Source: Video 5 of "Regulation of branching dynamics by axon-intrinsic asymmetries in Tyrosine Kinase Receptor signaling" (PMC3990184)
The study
The authors ask how dorsal cluster neurons (DCNs), whose axons grow into the medulla of the optic lobe, arrive at their adult number of axon branches, and test what Epidermal Growth Factor Receptor (EGFR) signalling does in this during pupal development.

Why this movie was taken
It is the control (wild-type) recording, to be compared with a matching movie of DCNs expressing a dominant-negative EGFR. A pupal brain, about 40 h after puparium formation, was dissected, kept alive in explant culture in a perfusion chamber and filmed with a fast resonant-scanning confocal microscope. Single greyscale panel; bright signal is the fluorescent label in DCN axons and their branches (probably membrane-bound CD8-GFP driven by ato-Gal4; not stated for this movie). Each image is a projection of a confocal stack, in general 30-40 sections. One stack every 5 min for 45 min; the file has more frames than time points. No clock or scale bar is visible in the frames supplied.

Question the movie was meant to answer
How, if at all, do the branches of control DCN axons change over minutes at this stage, and do different branches behave alike?

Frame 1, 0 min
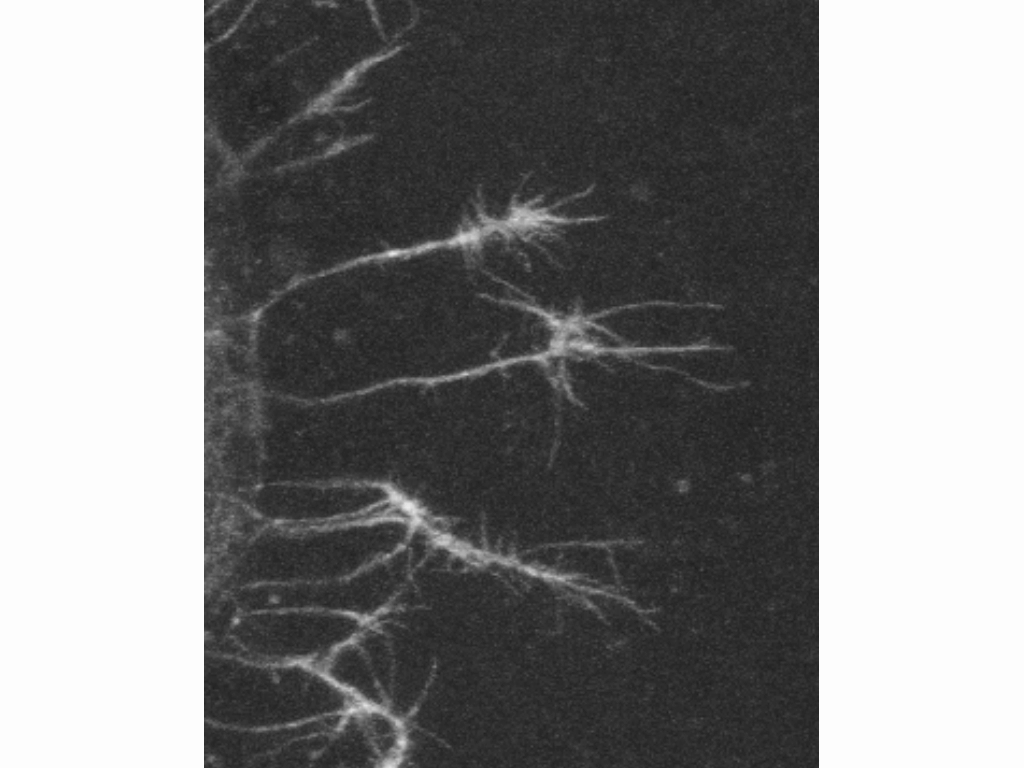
Dorsal cluster neurons send axons from the central brain into the optic lobe. Between about 25 and 50 h most of them withdraw toward the lobula, while a spaced subset, about 12 in the adult, stays in the medulla and begins to branch (PMC3589824), so at 40 h loss and growth are both expected. The label probably marks membrane, so even thin processes show, but not the cytoskeleton inside them. In growing axons generally, actin drives filopodia out and back, and those invaded by microtubules tend to become lasting branches. An axon can reach its adult branch number by adding branches steadily or by making too many and removing some. Filming unperturbed axons tests which branches grow, shrink or hold still, as a baseline for reduced EGFR signalling.

At the start, the axons have already left a diffusely labelled zone, probably the neuropil or fibre plexus they come from, and are heavily branched. Two neighbouring axons keep fairly smooth shafts and concentrate their processes distally: one ends in a dense tuft of short filopodia, the other in a crown with three long forward branches plus others pointing sideways and backward. One of the crown's backward processes already ends almost at the tuft's downward filopodia. Below them, several thin axons or branches converge on a thicker trunk, probably a fascicle, studded with short side processes. Branch length thus already differs widely, but one frame cannot tell which branches are growing, stable or retracting.

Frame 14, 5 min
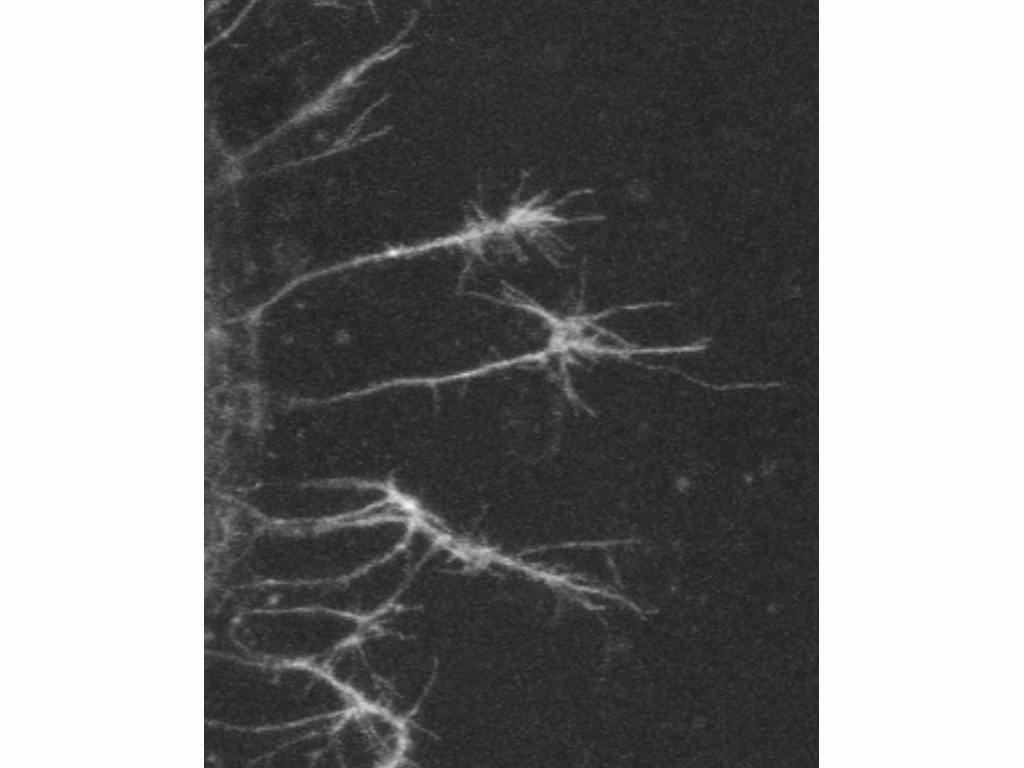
Branches of a single axon are already behaving differently, so growth and retraction must be set partly branch by branch, not only by a signal shared across the cell. In the crowned axon, the upper forward branch has shortened clearly and the middle one slightly, while the thin lower one and the longer backward branch have advanced. Opposite movements within one crown cannot come from tissue drift. The crown has also raised a tall, thin upright process toward the tuft, and a small side process on its shaft has lengthened. Its long, thin sideways process has dimmed to a diffuse trace over most of its former course, so it may have left the imaged depth rather than retracted.

The shafts and trunk keep their courses, so remodelling is concentrated in the fine processes. The likely cause is local actin assembly outpacing or falling behind disassembly and rearward flow, with microtubules perhaps steadying the shafts; neither is labelled. The tufted axon keeps its two leading processes, but a filopodium behind them now approaches the tip of its neighbour's longer backward branch, while the process that nearly bridged the gap before has shortened. Contact is uncertain in a projection. The fascicle has lost several short processes but kept its long side branch, and an axon nearer the top has sprouted a second prong.

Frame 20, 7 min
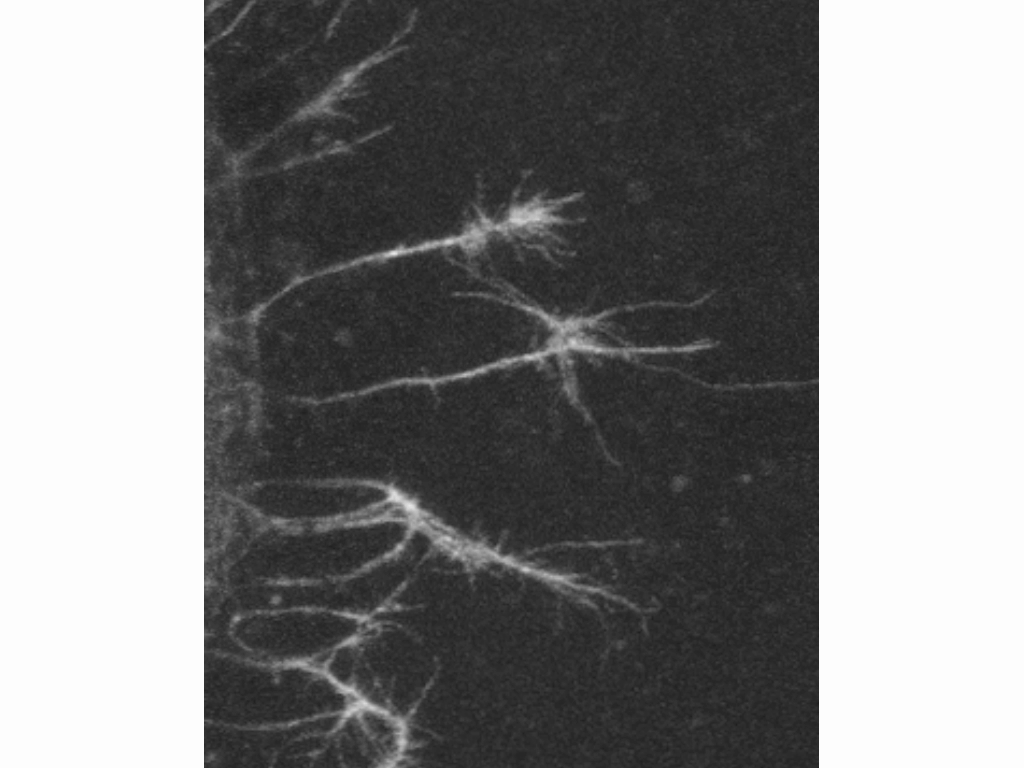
Retraction in these axons is reversible: the crowned axon's upper forward branch, which had shortened, has regrown well past its last tip position. A shrinking branch is therefore not necessarily being eliminated. The thin lower branch has instead kept advancing and now leaves the field, while the thicker middle one has barely moved. The sideways branch has pushed out a fine tip from its broader base, probably an actin-driven filopodium leading the thicker part. Meanwhile the tall upright process from the crown has gone within one interval, the small shaft process that lengthened earlier has shortened, and the upper axon has lost its second prong.

Several crown branches grew together as the neighbouring tuft's leading filopodia shortened, so a bias within each cell may add to branch-by-branch control. Between the two axons, the backward crown process that had drawn back has extended again and now looks continuous with the tuft. They may be touching, or only overlapping in depth. The fascicle is also adding processes: its tip has forked and a long, thin, curved process hangs from its distal underside. Its long side branch persists, and the fine process hanging from that branch has dimmed without clearly disappearing.

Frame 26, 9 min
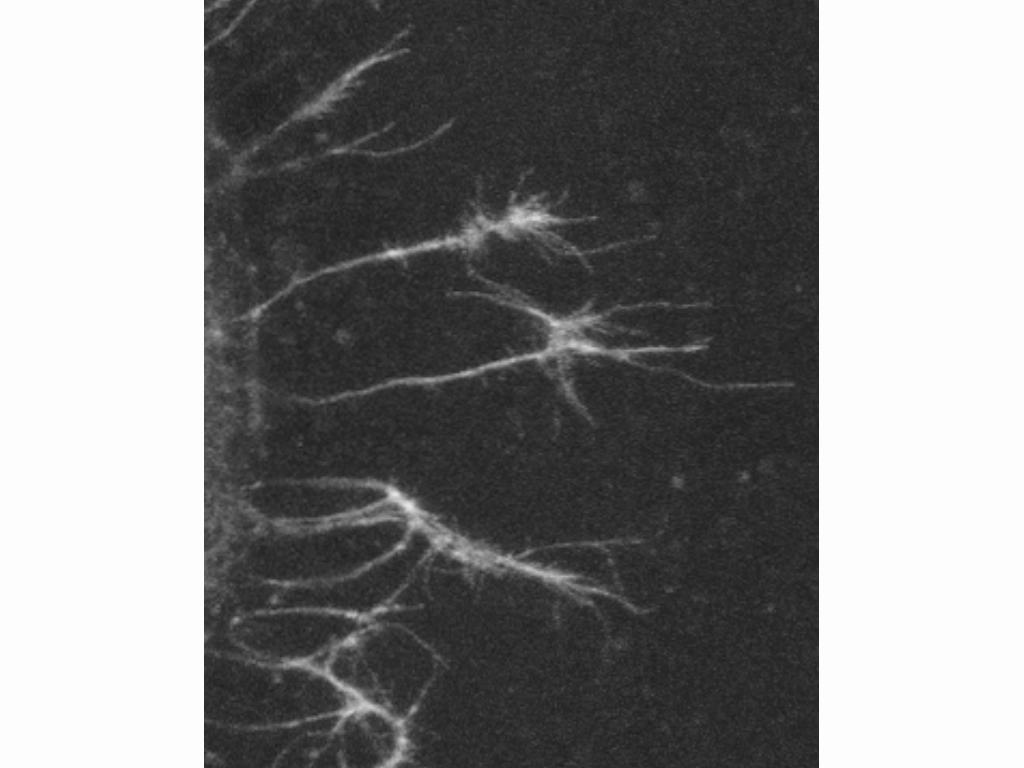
New processes are added while others are withdrawn, so these axons are turning over branches rather than simply accumulating them. The tufted axon has sent a long, thin filopodium forward from its lower side, and the lower of the two axons near the top is forked again by a curved process. In the crowned axon, the lower forward branch has drawn its tip back into view, the sideways branch has lost its fine extension but kept its broader base, and the small shaft process has gone. A detached-looking piece of the thin sideways process is visible again, as expected if part of it lies out of the imaged depth. Actin-driven protrusion and retraction probably explain the reversals, whereas the nearly unchanged middle branch may be steadied by microtubules.

The growth bias between the two axons has reversed, so it looks short-lived rather than a fixed difference between cells. Their apparent bridge persists, making contact somewhat more plausible, though overlap in depth would persist too. Among the lowest axons, a new curved process now reaches close to the tip of an upright one; contact is uncertain there too.

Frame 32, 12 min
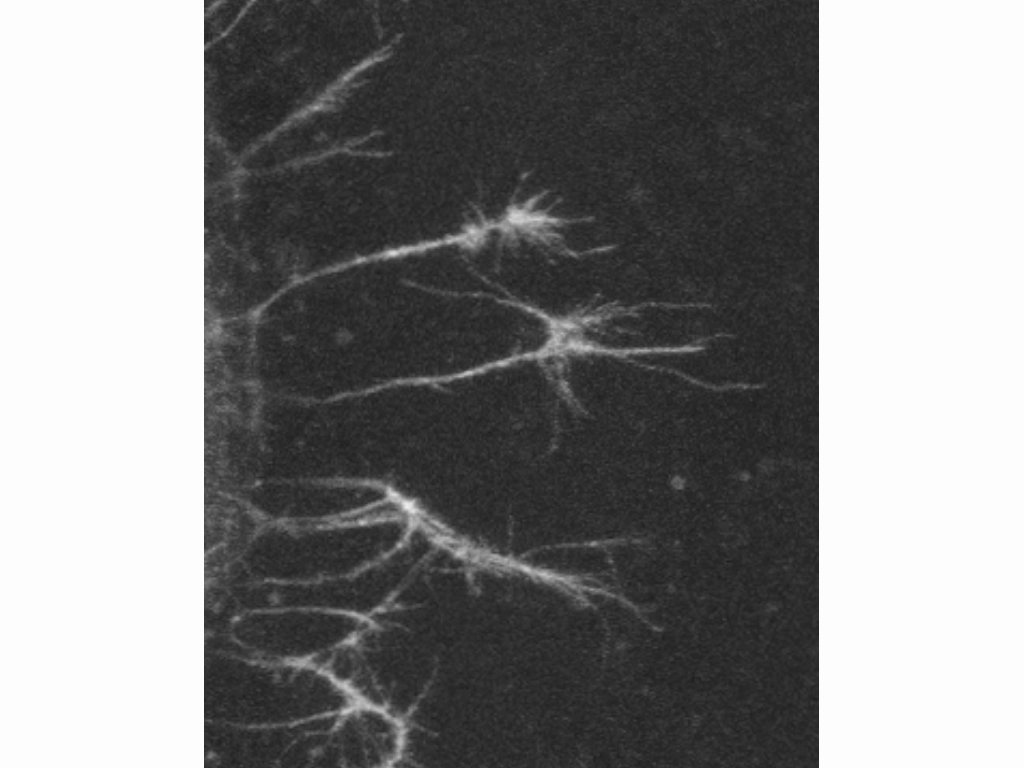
Most of the newest processes are not kept, so adding a process is a trial that often fails within minutes. The curved process that forked the upper axon has pulled back to a short prong, the tufted axon's long new filopodium has shortened, and the curved process among the lowest axons has gone, so any contact there did not hold it in place. Actin-based protrusions without microtubules would probably withdraw this readily.

Growth continues elsewhere. In the crowned axon, the longer backward branch has made its largest advance so far, along its neighbour's shaft. The middle branch keeps its thick shaft at the same length but sends a fine, upturned process beyond it, and the base of the upper branch has filled with fine processes. A small process has reappeared on the shaft near the earlier one, possibly at a site that favours protrusion. The thin sideways process is again traceable along its original course, so it either regrew there or returned to the imaged depth. The thin lower forward branch keeps retracting, while the fascicle's long side branch holds its length. The fascicle has also sent up a fine new process. The bridge between the two axons persists as a thin strand, but contact remains unproven.

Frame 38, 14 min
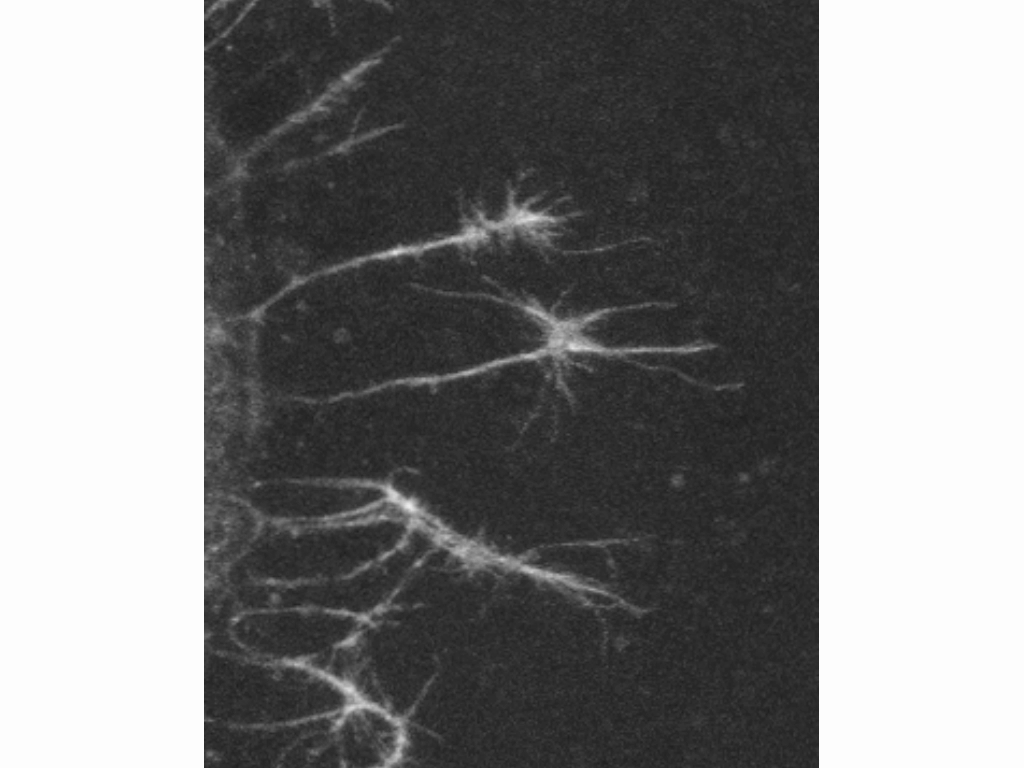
The axons keep trading one process for another. The tufted axon's long lower filopodium, which had been withdrawing, has regrown beyond its last tip, so even a thin, recent process can be rescued, probably by renewed actin assembly. In the crowned axon, the upper forward branch has shortened and lost the fine processes around its base, and the thin lower one retracts further. The middle branch has edged forward, the steadiest of the three so far. The main sideways branch has shortened while a new thin process has grown out beside it.

The apparent bridge between the two axons has opened: the crown's backward process now stops short of the tuft. Any contact there was not lasting, and overlap in depth remains possible.

The fascicle has lost its fine upright process and a lower side process but sprouted a hooked one at its proximal bend, so shafts also start protrusions. Its long side branch persists. The upper axon has lost one prong as the other lengthened.

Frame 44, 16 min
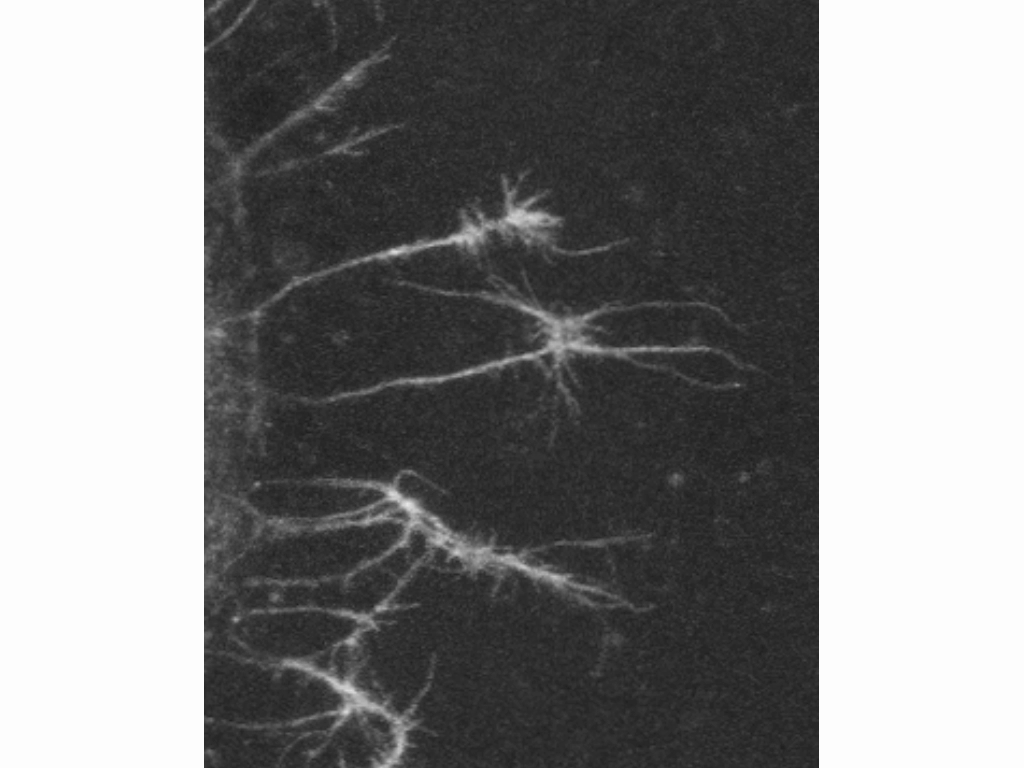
The crowned axon has switched its forward branches back toward growth. Its upper branch, which had been shortening, has rebounded well past its last tip, its second regrowth after a retraction. The middle branch, so far the steadiest, has also sent out a fine, curved tip. Its thicker base has not moved, so its stability seems to belong to the shaft (perhaps microtubule-filled), while its end can still explore, probably by actin assembly. The thin lower branch has nearly stopped retracting.

The neighbouring tuft has meanwhile drawn in its leading filopodia and shortened its long lower one, so the two cells again lean in opposite directions.

Elsewhere, turnover goes on. The crown has raised a new thin process beside its backward branches but lost a faint sideways one and a small shaft process. The fascicle's hooked process has lengthened into a long loop, so this shaft-born protrusion has survived its first minutes. The fascicle's long side branch still persists.

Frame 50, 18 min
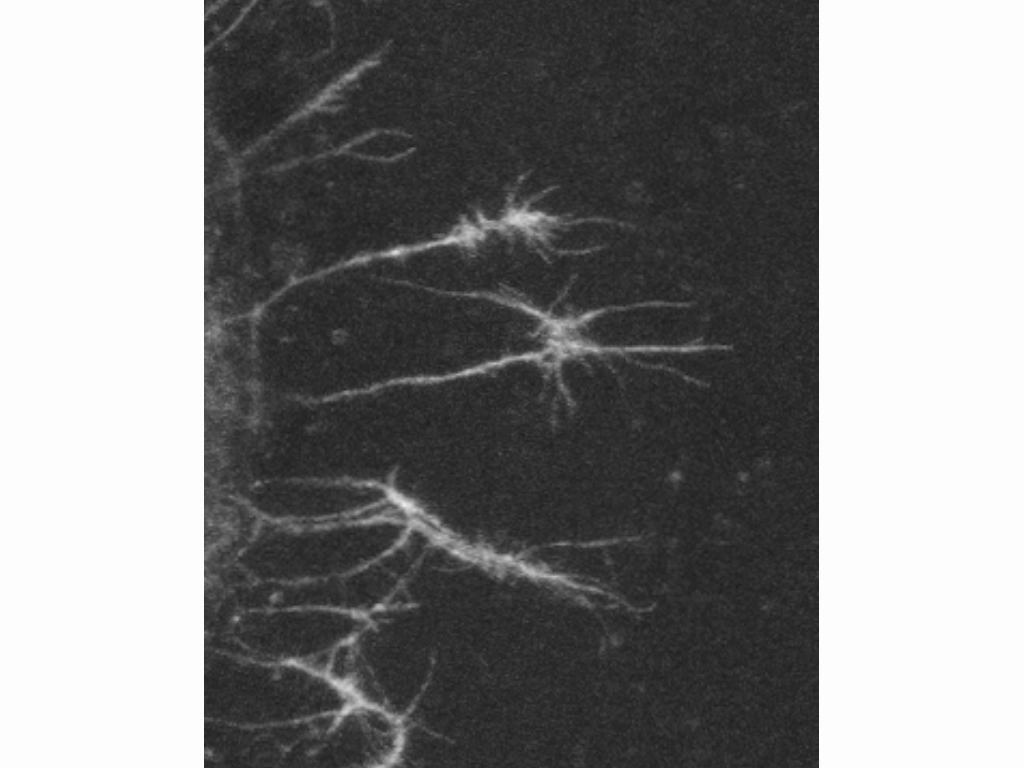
The crowned axon has swung back to withdrawal, so its advance was a brief burst, not sustained outgrowth. All three forward branches have shortened: the upper one most clearly, the lower one again, and the middle one by losing its curved tip. The middle branch's thick shaft remains extended, now ending straight with a tiny side prong, which supports a stable core with an exploratory end. The same cell still grows elsewhere: its backward branch has lengthened slightly and a new upright process has appeared, so the withdrawal is not cell-wide.

The fascicle's long hooked process has collapsed to a short spike, showing that length and a few minutes' survival do not secure a new process. It probably never gained lasting microtubule support or adhesion. The fascicle's long side branch persists.

The tuft has sent a thin filopodium forward while its lower one shortened. The upper axon is forked again, its short prong having regrown into a curved process, so a partly withdrawn process can restart growth.

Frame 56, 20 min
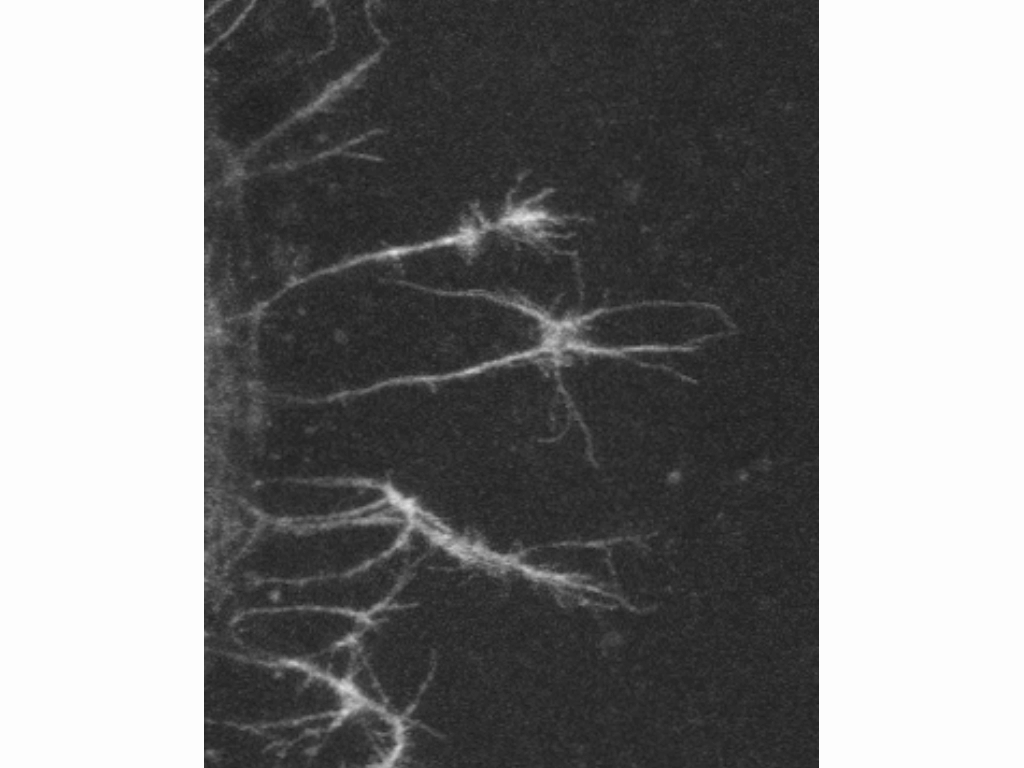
The crowned axon has resumed growth, and its sister branches now explore toward each other. The upper forward branch has lengthened and bent at its tip, while a long, thin process leaves the middle branch where its side prong was, and the two tips appear to meet. Sister branches often avoid each other in other neurons, so contact here would be informative, but overlap in depth is possible. The middle branch's straight end has withdrawn, so its stable core is shorter than I suggested at 18 min.

The sideways branch has sent out a long process and a curved companion, probably by fast actin assembly, while the lower forward branch shortens slightly. Between the neighbours, a new thin strand links the tuft's lower side to the crown's upper branch; which cell made it is unclear.

The tuft's long forward filopodium and both upper-axon prongs have shortened. The fascicle's long side branch persists and now bears fine side processes, so a lasting branch can host new trials.

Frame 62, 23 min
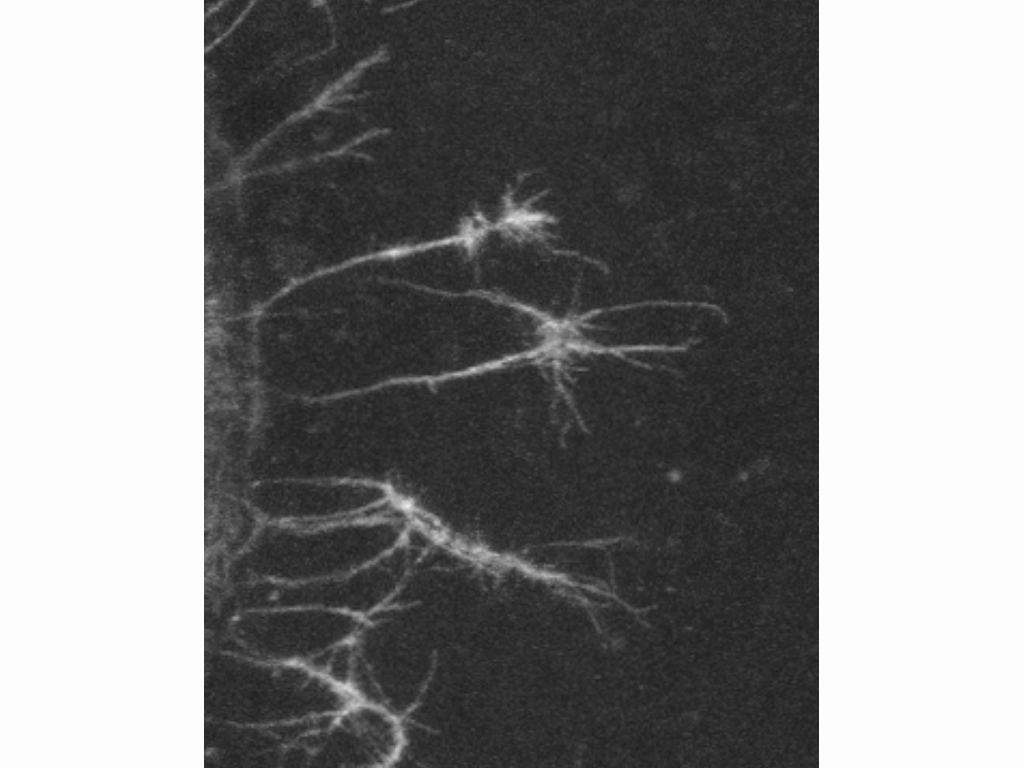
The crowned axon's sister branches have separated, so any contact between them at 20 min did not hold. The middle branch's thin process has withdrawn most, while the upper forward branch has shortened only slightly and kept a bent tip. Such a brief encounter would fit self-avoidance, but routine retraction, or overlap in depth with no contact, explains it equally well. The lower forward branch and the long sideways process have also shortened, and the latter's curved companion has lost its hook, probably as actin-based protrusion gave way to withdrawal.

Between the neighbours, the strand has come apart: the tuft's lower filopodium now reaches forward past a faint upright process from the crown, suggesting that two processes had overlapped or met. A new thin strand now spans from the tuft's proximal cluster to the crown's backward branch.

The uppermost axon has lost its curved extension but sprouted several short processes along its distal shaft. The fascicle has added a branch near its tip, while its long side branch persists, slightly shorter.

